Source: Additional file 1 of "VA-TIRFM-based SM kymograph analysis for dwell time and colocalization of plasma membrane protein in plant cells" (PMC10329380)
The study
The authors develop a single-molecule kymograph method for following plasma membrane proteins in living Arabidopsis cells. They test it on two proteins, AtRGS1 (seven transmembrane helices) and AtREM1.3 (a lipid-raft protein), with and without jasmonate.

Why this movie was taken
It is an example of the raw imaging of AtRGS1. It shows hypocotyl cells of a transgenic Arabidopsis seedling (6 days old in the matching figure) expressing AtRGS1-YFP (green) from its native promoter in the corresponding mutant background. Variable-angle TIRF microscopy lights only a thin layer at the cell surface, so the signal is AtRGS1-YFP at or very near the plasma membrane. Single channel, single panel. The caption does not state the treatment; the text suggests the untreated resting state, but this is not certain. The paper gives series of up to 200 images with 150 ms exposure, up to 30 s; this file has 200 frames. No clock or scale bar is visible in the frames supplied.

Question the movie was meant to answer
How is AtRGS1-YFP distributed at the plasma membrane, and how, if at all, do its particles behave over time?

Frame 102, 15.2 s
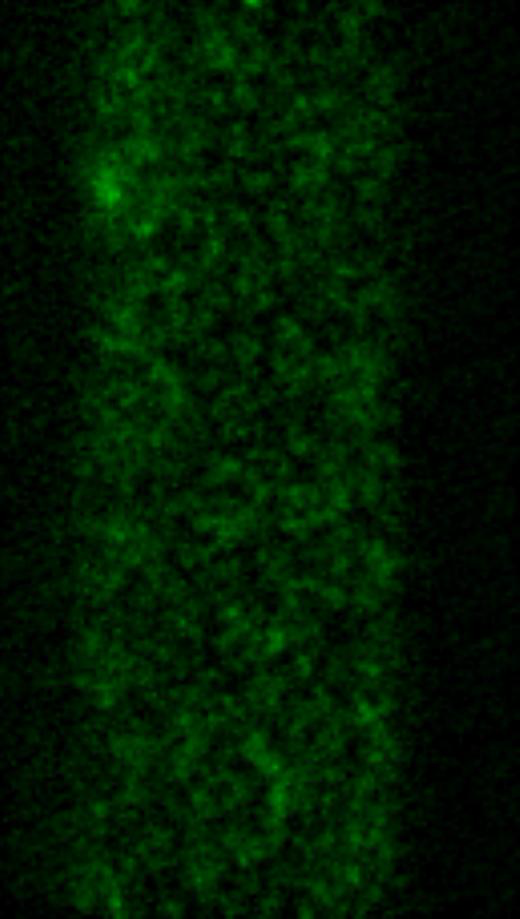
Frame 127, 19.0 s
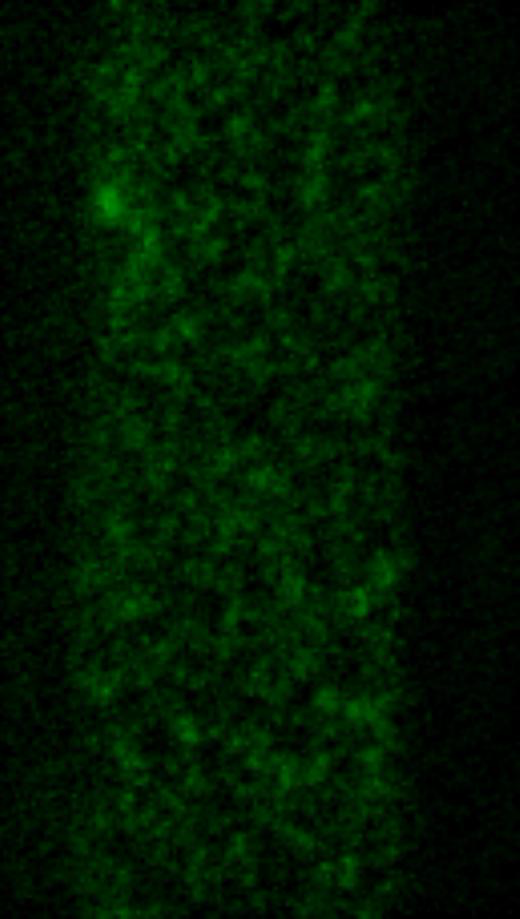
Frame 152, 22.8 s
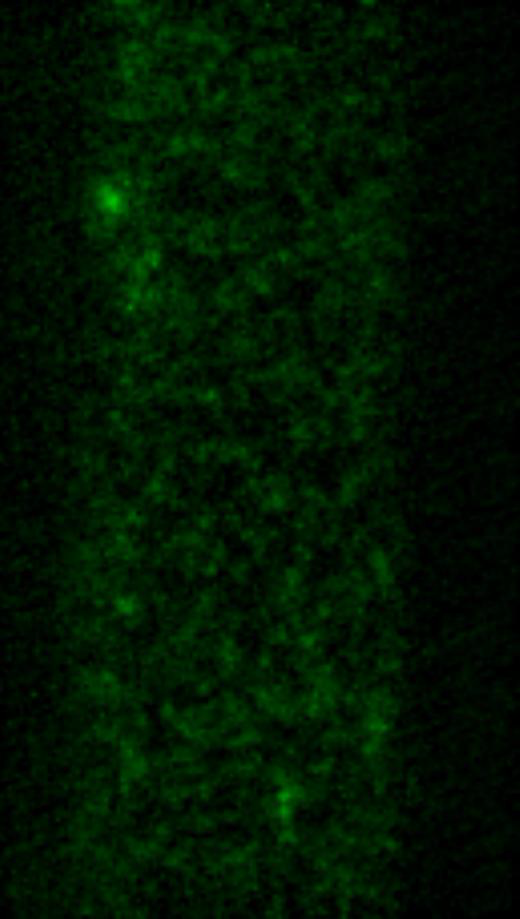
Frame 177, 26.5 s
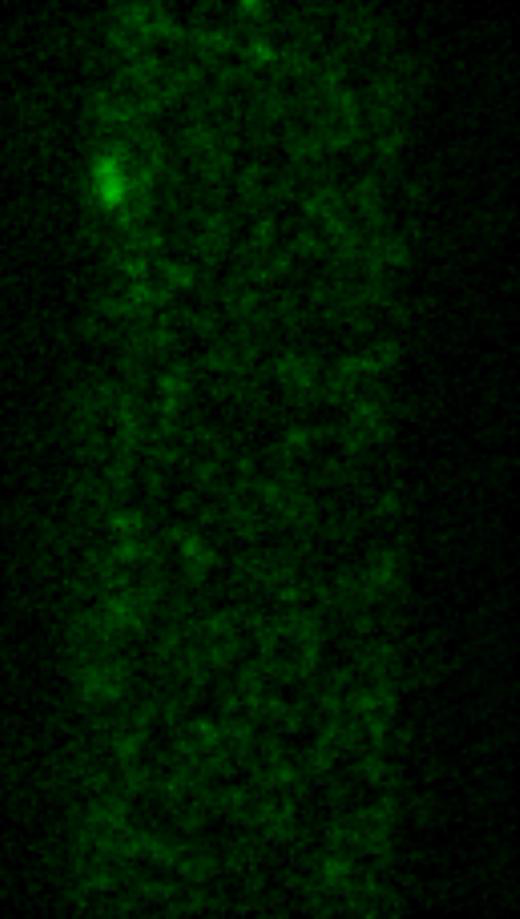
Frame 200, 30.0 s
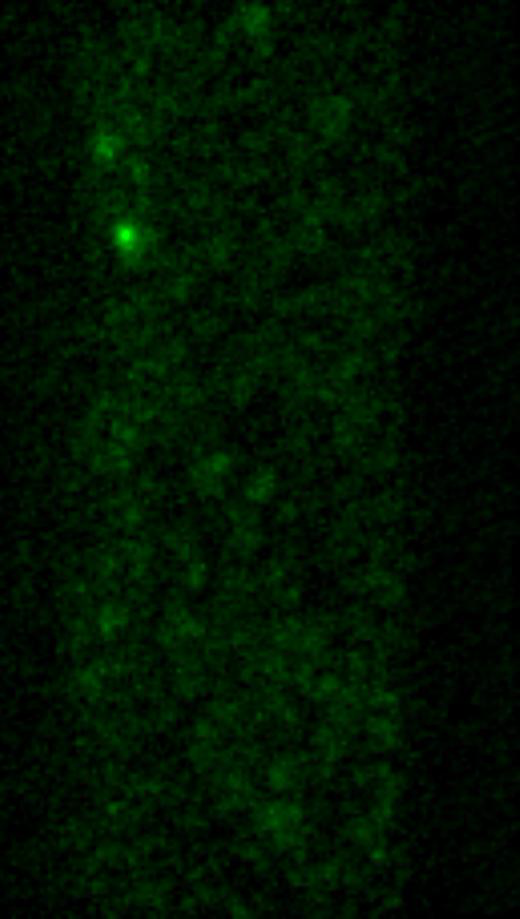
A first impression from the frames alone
The moving body becomes compact and about twice as bright while its sister dims and the mosaic bleaches. Seen: from 27.3 to 30.0 s the travelling body sharpens and brightens, while the other body weakens modestly. Inference: the opposite changes argue against a global focus or laser change. They fit a carrier approaching the membrane or focal plane as the other recedes, or unequal partition or transfer of AtRGS1. An approach late in the run could precede docking or fusion, but the movie ends first.

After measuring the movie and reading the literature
One of two separating AtRGS1 bodies brightens
In one event in one plant cell, after a bright AtRGS1 patch becomes two bodies, the one moving away from the cell edge grows about 1.4 to 1.8 times brighter without clearly sharpening; moving closer to the lit cell surface would explain it, but that cause was not tested.

AtRGS1-YFP forms a fine mosaic at the plasma membrane. At the left flank of this one cell a brighter patch becomes distinct from about frame 94 and resolves into two bodies by frames 172-181. The body nearer mid-cell then travels away and brightens. This is one event in one movie; depth, division and docking could not be tested.

What is seen: net light rises from 36.8k to 63.9k between frames 183-187 and 196-200, 1.74-fold, and 1.74-1.81-fold for apertures of 6-18 px. Counting only after clear separation gives 1.32-1.46-fold, and a joint two-body fit 1.37-fold, so "about twice" describes peak height better than total light. Its absolute gain is the largest of 73 tracks, though several dimmer tracks have larger fold changes.

Sharpening is not confirmed: single-body width stays near 7.4 px, although the joint fit narrows from 10.3 to 8.8 px. Sister dimming is weak: it ends 23% lower but had recovered to 39-40k at frames 191-194, after the moving body had gained most of its light. Frame-to-frame changes barely oppose each other (-0.15). The mosaic loses only a few percent.

What is inferred: rising integrated light at steady width argues against refocusing alone, the reader's own refutation test. The two bodies together gain 8-33% depending on method, so transfer alone does not fit. I favour approach to the membrane in a thin light field, about 55%. The evidence against is real: the flank's brightness gradient is flat in the body's final rows, and an earlier excursion I had counted as reversible proved to be separation of the bodies, because their combined light rose and stayed up. Real gain of AtRGS1 remains possible; no repeated arriving puncta were detected, but faint ones would be missed.

The source paper very probably plots this event, unremarked. Fig. 3D, the untreated control, has a track that begins halfway, forks late and ends with one bright and one dim branch; six landmarks fit one time axis within about 3 frames. Its time bar implies about 77 ms per frame rather than 150 ms, so seconds are unsafe. All four supplementary PDFs were viewed, and the event was not recognised in any.

Slow brightening of single spots entering an evanescent field is known, as in a chromaffin-cell study. What remains new is a measurement of one AtRGS1 example. Two-angle imaging with endosome and TGN markers would decide between approach and gain.

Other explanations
1. Real gain of AtRGS1 (fusion with small carriers, recruitment): about 18%. For: total rises at steady width, and the pre-separation total also rose without returning. Against, weakly: only one extra punctum crossed threshold within 45 px in frames 182-200 (frame 186); carriers below threshold would be missed.
2. Unequal partition or transfer from the sister: about 7%. For: sister ends 23% dimmer; levels correlate -0.52. Against: frame changes correlate only -0.15; mid gains 27k, sister loses 9k; at frames 191-194 sister is 39-40k while mid is already 53-60k.
3. YFP brightness change (e.g. compartment pH; YFP is acid-sensitive, established knowledge): about 6%. Untestable here.
4. Measurement artefact from overlap, background or saturation as the whole cause: about 6%. It may inflate 1.74x; rise is 1.32-1.46x once bodies are well separated, and 1.37x by joint fit.
5. Pure refocusing or global focus/laser change: about 3%. Against: a check.
Remainder about 5%: unlisted.
Separate question, not exclusive of these: one body dividing or two overlapping bodies drifting apart. The patch is broad and changing long before frame 172; fission is not shown and two bodies are at least as likely.

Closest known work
Nearest on the event: PMC10329380 (source, opened): Fig. 3D very probably plots the fork and bright branch, without comment. New here: the intensity, width and summed-signal measurements only.
Nearest on the optics: PMC1876815 (opened at passages): chromaffin vesicles entering or leaving the evanescent field show slow increases or decreases of single spots. Same behaviour; different cell and cargo.
PMC6695760 (opened at passages): AtRGS1-YFP by VA-TIRFM in hypocotyl, puncta of varied intensity and JA-induced endocytosis; no separating pair in passages read.
PMC3219692 (opened at passages): VA-TIRFM in Arabidopsis, lateral-movement and blinking modes; not this event.
PMC3091875 (abstract opening only): fission of animal tubular endosomes triggers movement; a lead.
PMC1533916: not in the open collection, unread.

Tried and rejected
Focus/laser change (flat cell mean); repeated frames (none); saturation (too few pixels, would hide the rise); aperture choice (fold stable for 6-18 px); transfer alone (sum and timing); narrowing as cause. Fold-rise ranking rejected because dim tracks reach 2-3.6x from near background. Large-box flux too noisy. Reversible earlier excursion: withdrawn after the union-mask test. Flank gradient: present but uneven. Arriving carriers: none beyond one frame, limited sensitivity.

